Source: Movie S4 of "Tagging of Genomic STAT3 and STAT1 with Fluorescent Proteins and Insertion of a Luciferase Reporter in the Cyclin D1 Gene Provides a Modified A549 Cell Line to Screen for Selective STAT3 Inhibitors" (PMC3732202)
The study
The authors use zinc finger nucleases to insert fluorescent protein sequences into the endogenous STAT3 and STAT1 genes of human A549 lung carcinoma cells. They film the two tagged transcription factors in live cells given cytokines, with or without candidate inhibitors.

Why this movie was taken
It tests a small molecule, Cpd3, reported to bind the SH2 domain of STAT3. Cells of an isolated knock-in clone were pre-incubated with 10 µM Cpd3 for 1 hour, then given a mixture of IL-6 and IFN-γ (100 ng/ml each in the related figure; the on-screen label reads "+ INF-γ / IL-6"). Left panel: DIC image. Right panel: the same field, merged fluorescence, with STAT1-GFP in green and RFP-STAT3 in red; overlap looks yellow. Live widefield imaging, 40x oil objective in the related figure. 14 frames; the printed clock runs from 0 h 00 m to 0 h 37 m. The exact moment of cytokine addition and the scale are not stated for the movie.

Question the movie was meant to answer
In cells pre-treated with Cpd3, where in the cell is each tagged protein before and after the cytokines are added?

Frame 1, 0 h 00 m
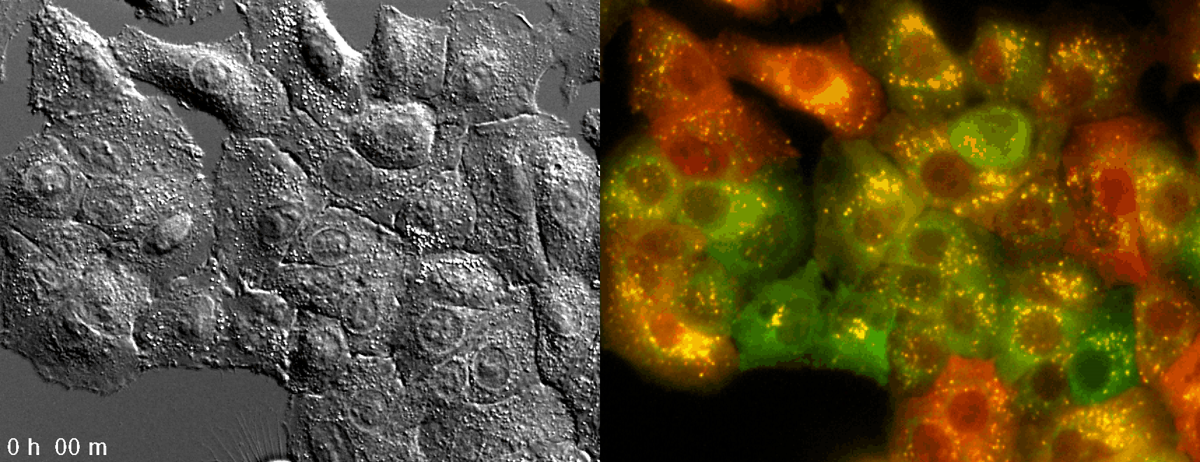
These A549 lung carcinoma cells form a spread epithelial island and carry STAT1-GFP and RFP-STAT3 expressed from their own genes. From other work, latent STATs shuttle between cytoplasm and nucleus (PMC6895884). IL-6, through gp130 and JAKs, leads mainly to STAT3 phosphorylation, and IFN-γ, through its receptor and JAK1/2, mainly to STAT1. Each STAT uses its SH2 domain twice, to dock on the phosphorylated receptor and to pair with another phosphorylated STAT; the dimers then accumulate in the nucleus. Cpd3 should therefore hold STAT3 in the cytoplasm, while STAT1 tests whether the block is selective.

The cells now look unstimulated, with no cytokine label on screen. STAT1-GFP is the more excluded, at roughly 0.65 of the cytoplasmic level over the typical nucleus. RFP-STAT3 stands at about 0.9, consistent with basal STAT3 shuttling. Even the brightest STAT3-rich cell, the elongated one, has a nucleus dimmer than the cytoplasm beside it in both proteins. The balance of the two proteins varies widely between cells, even within one clone.

Clustered perinuclear granules shine in both channels. The same cell line shows them without Cpd3, so compound is not needed to explain them; autofluorescent lysosomes or lamellar bodies are more likely, and I would not read them as STAT1–STAT3 complexes. Resting cells without Cpd3 also show a similar STAT distribution, so the compound alone has no obvious effect on it.

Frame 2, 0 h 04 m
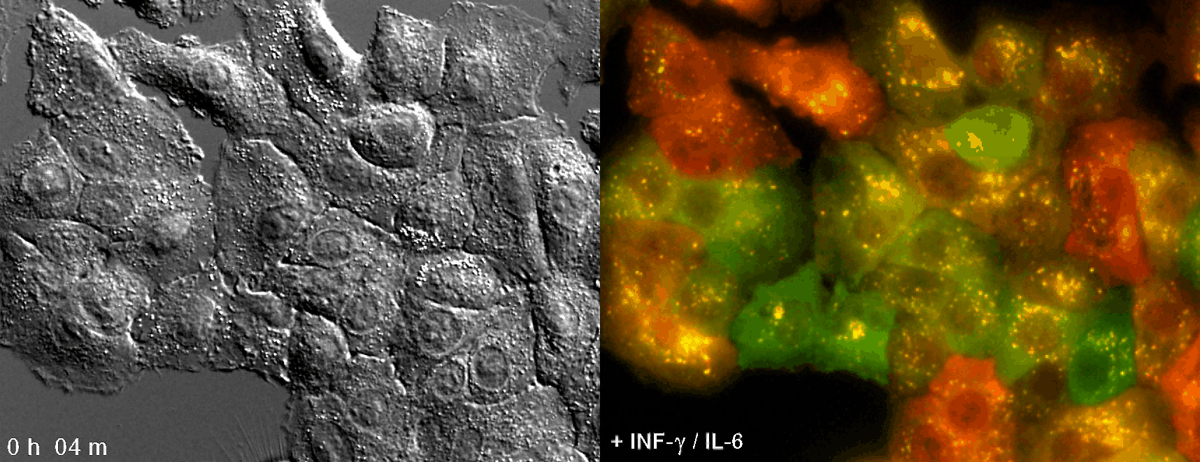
The cytokines are now on, but no clear wave of nuclear entry has begun. RFP-STAT3 has not gathered in nuclei: its level over them is still about 0.9 of the cytoplasm. STAT1-GFP nuclei stand out a little less as dark discs, and the rounded, STAT1-rich cell looks almost evenly filled. That could be the first STAT1-GFP entering, but nuclear edges also softened in STAT3-rich cells and fine detail blurred in both channels, so a focus change accounts for some of it and I would not call it a response yet.

A lag is expected: receptor assembly, JAK activation, STAT phosphorylation and dimerisation come before import. It need not be long, though. In the same line given this mixture without Cpd3, RFP-STAT3 already slightly exceeds the cytoplasm in the typical nucleus in the first frame after addition, at 5 min. Flat STAT3 here is therefore a first hint of blockade, but only a hint, because the moment of addition within the interval is unknown in both movies.

The perinuclear granules have rearranged within their cells but persist, which fits motile vesicles better than cytokine-induced STAT complexes, since they were there before addition.

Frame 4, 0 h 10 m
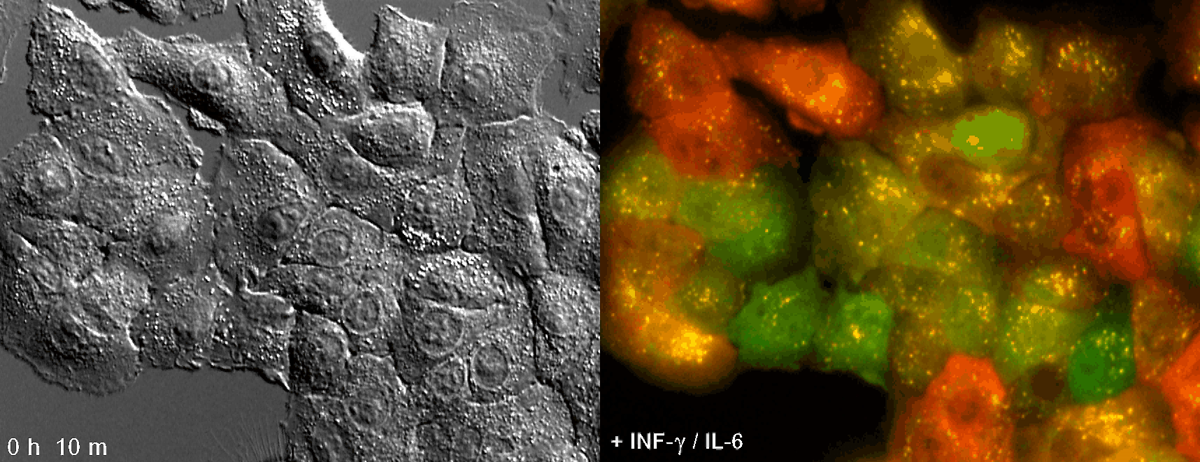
STAT1-GFP is now moving into nuclei, while RFP-STAT3 shows no matching entry. In the STAT1-rich pair at the island's lower edge, the dark nuclear discs fade by 7 min. By 10 min one nucleus is brighter than its cytoplasm and the other has filled in, leaving small dark spots that are probably nucleoli. Entry is broader than this pair: STAT1-GFP over the typical nucleus now equals the cytoplasm, and the elongated STAT3-rich cell's dark nuclear hole has filled too. Reversal of nuclear contrast argues against mere defocus, so the ambiguous softening at 4 min may have been the start.

IFN-γ signalling through JAK1/2 is therefore probably intact: STAT1 is phosphorylated, pairs and is imported faster than it leaves. RFP-STAT3 over nuclei still only matches or falls below the cytoplasm in nearly all cells. In the same line without Cpd3, nuclear RFP-STAT3 has reached about twice the cytoplasmic level by 10 min after recording began, ahead of STAT1. Slow IL-6 signalling in these cells in general is therefore a poor explanation, and STAT3 blockade by Cpd3 a good one. In several STAT3-rich cells STAT1-GFP is still excluded, so entry is not synchronous.

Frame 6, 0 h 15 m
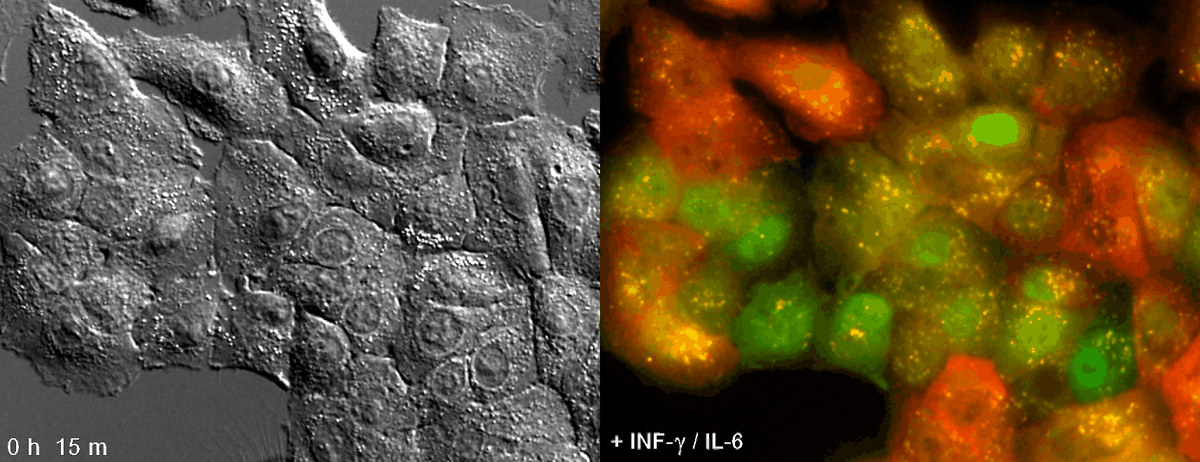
STAT1-GFP import has spread through much of the island and now outpaces export, so entry has become true nuclear accumulation. By 12 min, compact STAT1-GFP nuclei stand out in the STAT1-rich cells and in several mixed cells at the centre; by 15 min the typical nucleus holds about 1.4 times the cytoplasmic signal, and some show dark spots that are probably nucleoli. In the bright, compact upper cell, the strongest signal contracts from most of the cell to an oval nucleus as the cytoplasm dims, which suggests redistribution rather than new synthesis.

The mixed cells are the most informative: their nuclei become richer in STAT1 relative to STAT3 than the surrounding cytoplasm. General import therefore works there, and STAT1 probably enters mainly as homodimers, since abundant STAT1–STAT3 heterodimers should carry RFP-STAT3 along. STAT3-rich cells sense IFN-γ too: STAT1-GFP over their nuclei has risen, in the elongated cell nearly doubling since 0 min, though in most of the others it still only approaches the cytoplasmic level.

RFP-STAT3 remains near 0.95 of the cytoplasm over the typical nucleus. At the same clock time without Cpd3, it is nearly threefold nuclear, so the line does respond to this IL-6 mixture and the case for a STAT3-selective block is strong.

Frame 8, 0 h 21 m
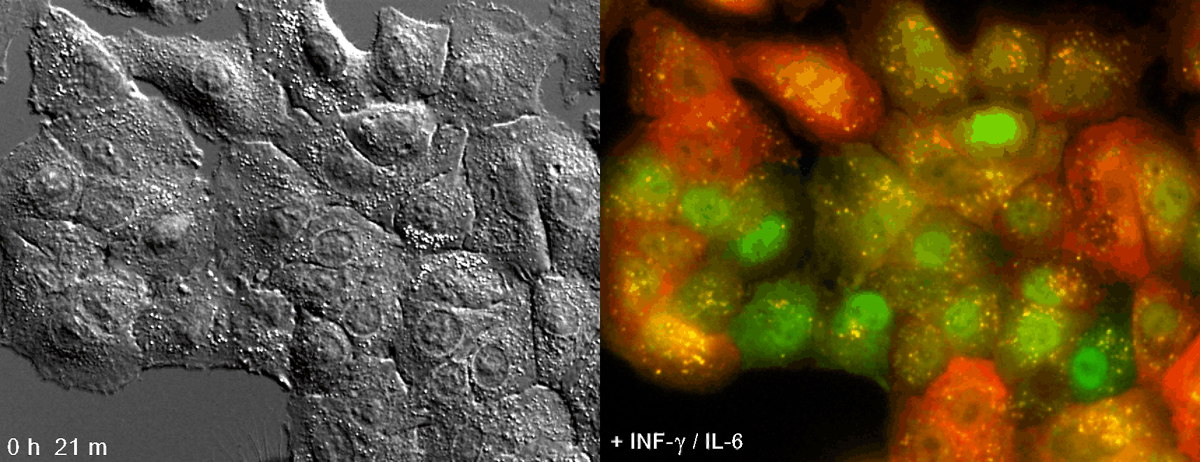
STAT1-GFP keeps accumulating in nuclei, and the slower cells are now catching up. In the central mixed cells, nuclei that were faint at 15 min become distinct by 18-21 min. At the lower edge, one STAT1-rich cell's cytoplasm dims around its bright nucleus, while its neighbour, evenly filled before, now shows a nucleus above its cytoplasm. The elongated STAT3-rich cell joins them: its nucleus emerges as a distinct STAT1-GFP disc at 18 min. Signal over that nucleus is now more than twice its starting level while STAT1-GFP over the whole cell is unchanged, the clearest evidence here for redistribution of existing STAT1. The early responders change less, perhaps because import is nearing balance with dephosphorylation and export, although the brightest nucleus may be too close to display saturation to judge.

RFP-STAT3 still shows no comparable shift: nuclei in the upper-left and lower-edge STAT3-rich cells remain near or below cytoplasmic level, even as they slowly gain STAT1. Without Cpd3, RFP-STAT3 has levelled off at about three times the cytoplasm by this time. Slow STAT3 import and a line that hardly answers IL-6 are both weak explanations now. Cpd3 blockade is the likeliest, although the site of the block, SH2 domain or further upstream, is not visible here.

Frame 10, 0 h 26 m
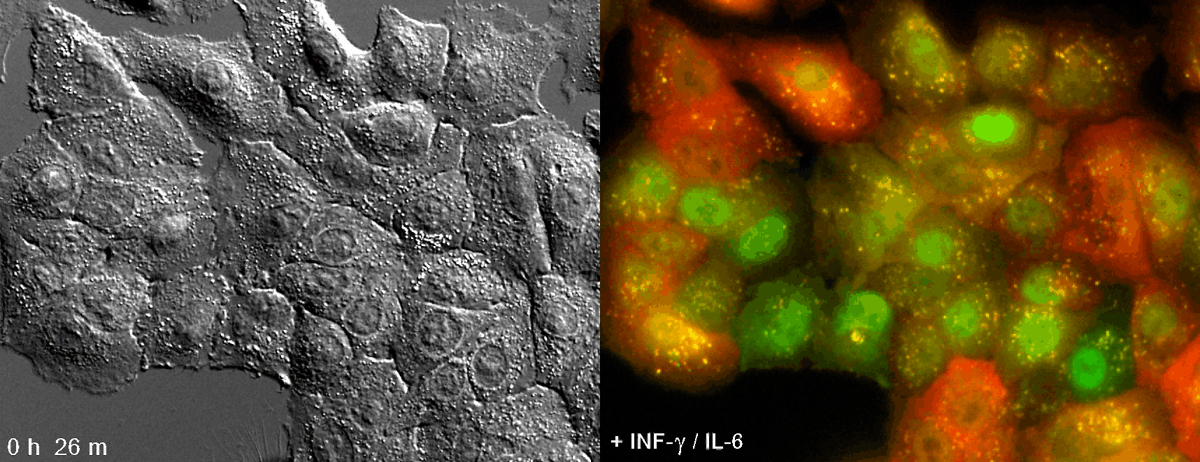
STAT1-GFP accumulation is now approaching a plateau in the early responders, while some slower cells still gain nuclear contrast. The brightest STAT1-rich nuclei barely change, but nuclei in the upper mixed cell and the central cell separate more clearly from their cytoplasm by 23-26 min. A steady state would mean that import of phosphorylated STAT1 is roughly matched by dephosphorylation and export.

The elongated STAT3-rich cell shows the split between the two proteins inside one cell. Its nucleus, where DIC places it, keeps gaining STAT1-GFP, now nearly three times its starting signal. RFP-STAT3 over the same nucleus is close to that of the cytoplasm around it and does not exceed its brightest perinuclear cytoplasm. It is somewhat higher than at the start, so a small STAT3 gain is possible in this cell.

The STAT3-rich cells at the upper left and lower edge lag in STAT1: their STAT1-GFP nuclei have gone from clearly dark to level with or just above the cytoplasm, while RFP-STAT3 stays level or lower. STAT3 is still not accumulating as it does without Cpd3, as expected for blockade.

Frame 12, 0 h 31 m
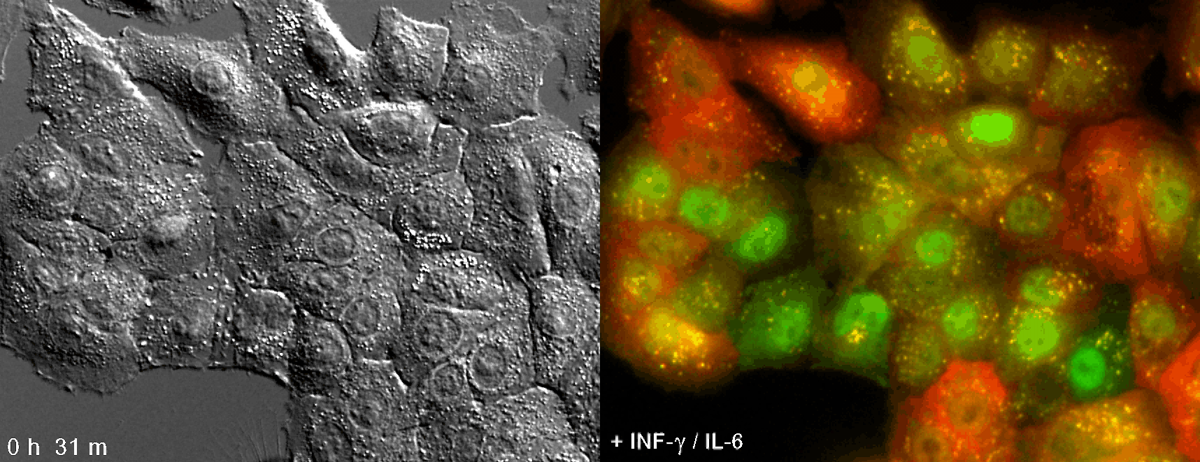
STAT1-GFP is now close to steady state: early-responding nuclei hold their signal from 26 to 31 min, with no nuclear decline. Probably JAKs keep rephosphorylating STAT1 as the phosphatase TC45, its main inactivating enzyme in other cells (PMC3898874), releases it for export, so a constant level need not mean a static pool.

The remaining gain is in slower cells. The upper mixed cell's nucleus brightens further in STAT1-GFP. In the STAT3-rich cells at the lower edge, STAT1-GFP nuclei now stand slightly above the cytoplasm, with dark spots that are probably nucleoli. The elongated cell's nucleus also edges up while its cytoplasm does not gain and STAT1-GFP over the whole cell is constant, which favours continued import over a focus change.

RFP-STAT3 in the lower-edge cells stays below the cytoplasm, at about three quarters of it, in the same nuclei that have just taken up STAT1. Upper-left nuclei are near or slightly below cytoplasmic level. With STAT1 near plateau, a mere delay in STAT3 import looks very unlikely.

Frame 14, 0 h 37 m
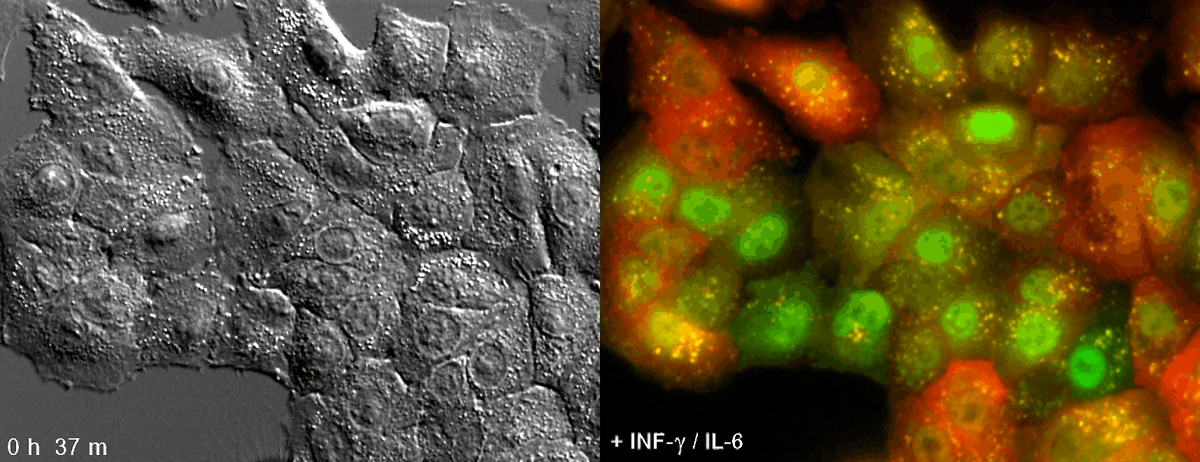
The two STATs end the movie in different places: STAT1-GFP is held in nuclei across most of the island, at about 1.9 times the cytoplasm in the typical nucleus, while RFP-STAT3 has not concentrated there and is roughly level between the two compartments. Early-responding nuclei keep their STAT1 signal from 31 to 37 min, so continued STAT1 activation probably still balances dephosphorylation and export.

The elongated STAT3-rich cell keeps a bright STAT1-GFP nucleus without a matching RFP-STAT3 one. A mixed cell right of centre shows the same split, with probable nucleoli dark within its STAT1-GFP nucleus. Upper-left and lower-edge STAT3-rich nuclei now hold modestly more STAT1 than their cytoplasm, but no comparable STAT3.

The large STAT3-rich cell near the right margin responds least. Its oval nucleus, outlined in DIC, was dark for STAT1-GFP at 0 min and has since roughly doubled its signal, but only to about the level of the thick cytoplasm beside it; RFP-STAT3 has changed much less.

Overall, this fits STAT3 blockade by Cpd3 with IFN-γ–STAT1 signalling largely spared. Without Cpd3, the same line and mixture drive RFP-STAT3 to about threefold nuclear and STAT1-GFP to about twofold. Those cells were filmed separately, and a vehicle control is not shown.

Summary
STAT1 and STAT3 are latent transcription factors. From other work, receptor-bound JAKs phosphorylate them, SH2 domains pair them, and the dimers accumulate in nuclei while import exceeds export. At 0 min, before the cytokine label, these Cpd3-treated A549 cells excluded STAT1-GFP from most nuclei (about 0.65 of the cytoplasmic signal) and held RFP-STAT3 slightly lower there than outside (about 0.9), much like cells of the line without Cpd3. At 4 min, with cytokines on, the change was ambiguous. By 10 min, STAT1-GFP over the typical nucleus matched the cytoplasm. By 15–21 min it had accumulated across much of the island (about 1.4–1.5 times the cytoplasm) as cytoplasm dimmed in responding cells; whole-cell signal stayed constant in the elongated cell, so existing protein was redistributed. Slower cells kept catching up, and early responders held their nuclear signal to 37 min (typically about 1.9 times), probably because phosphorylation and import balanced dephosphorylation and export. RFP-STAT3 showed no comparable shift, ending about level between nucleus and cytoplasm.

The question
Before cytokines, both proteins are mainly cytoplasmic, with STAT1-GFP the more excluded and some RFP-STAT3 in nuclei (0 min). Afterwards, STAT1-GFP becomes nuclear in most cells (starting by 10 min, clear at 15–21, sustained at 26–37), whereas RFP-STAT3 does not accumulate; a small gain, as perhaps in the elongated cell, cannot be excluded. The contrast with the same line given the mixture without Cpd3 (Movie S1) is strong: there RFP-STAT3 exceeds the cytoplasm about 1.5-fold by 7 min and about threefold from 18 min, while STAT1-GFP reaches about twofold. Poor IL-6 responsiveness of the line is therefore unlikely, and selective STAT3 blockade by Cpd3 is well supported. STAT1 entry appears somewhat slower with Cpd3, but display scaling and the exact moment of addition differ between movies. A vehicle control is not shown, and the movie cannot tell an SH2-domain block from one further upstream.

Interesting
1. Cells of one clone differ widely in STAT1:STAT3 balance, already at 0 min. This could reflect unequal allele expression, protein turnover or clone instability. The variation is clear, its cause unknown. Re-cloning extreme cells, allele-specific RNA measurement and long-term imaging would show whether it is inherited.

2. STAT3-rich cells accumulate STAT1 later and less: at 15 min the third of cells richest in STAT3 still have STAT1 nuclei slightly dimmer than the cytoplasm, while the rest are at about 1.4 times. The elongated cell is an exception, with a distinct STAT1-GFP nucleus from 18 min. A milder version of the trend appears without Cpd3, so the compound is not its sole cause. Low STAT1, few IFN-γ receptors or competition from STAT3 could explain it; weak STAT1-GFP over background could exaggerate it. STAT3 knockdown with single-cell phospho-STAT1 staining would test it.

3. A compound reported under the name Cpd3, probably the same one, needed 91 µM to halve IL-6-driven STAT3 phosphorylation and 131 µM to halve STAT3 nuclear entry in other cells, and spared IFN-γ-driven STAT1 phosphorylation at 300 µM (PMC2653189). Yet 10 µM almost abolishes STAT3 accumulation here. Assay or cell differences, or an additional target in the IL-6 pathway, could explain the gap. I am confident of the missing accumulation, not of the mechanism. A dose series with phospho-STAT3 and phospho-JAK measurements in these cells would separate these.

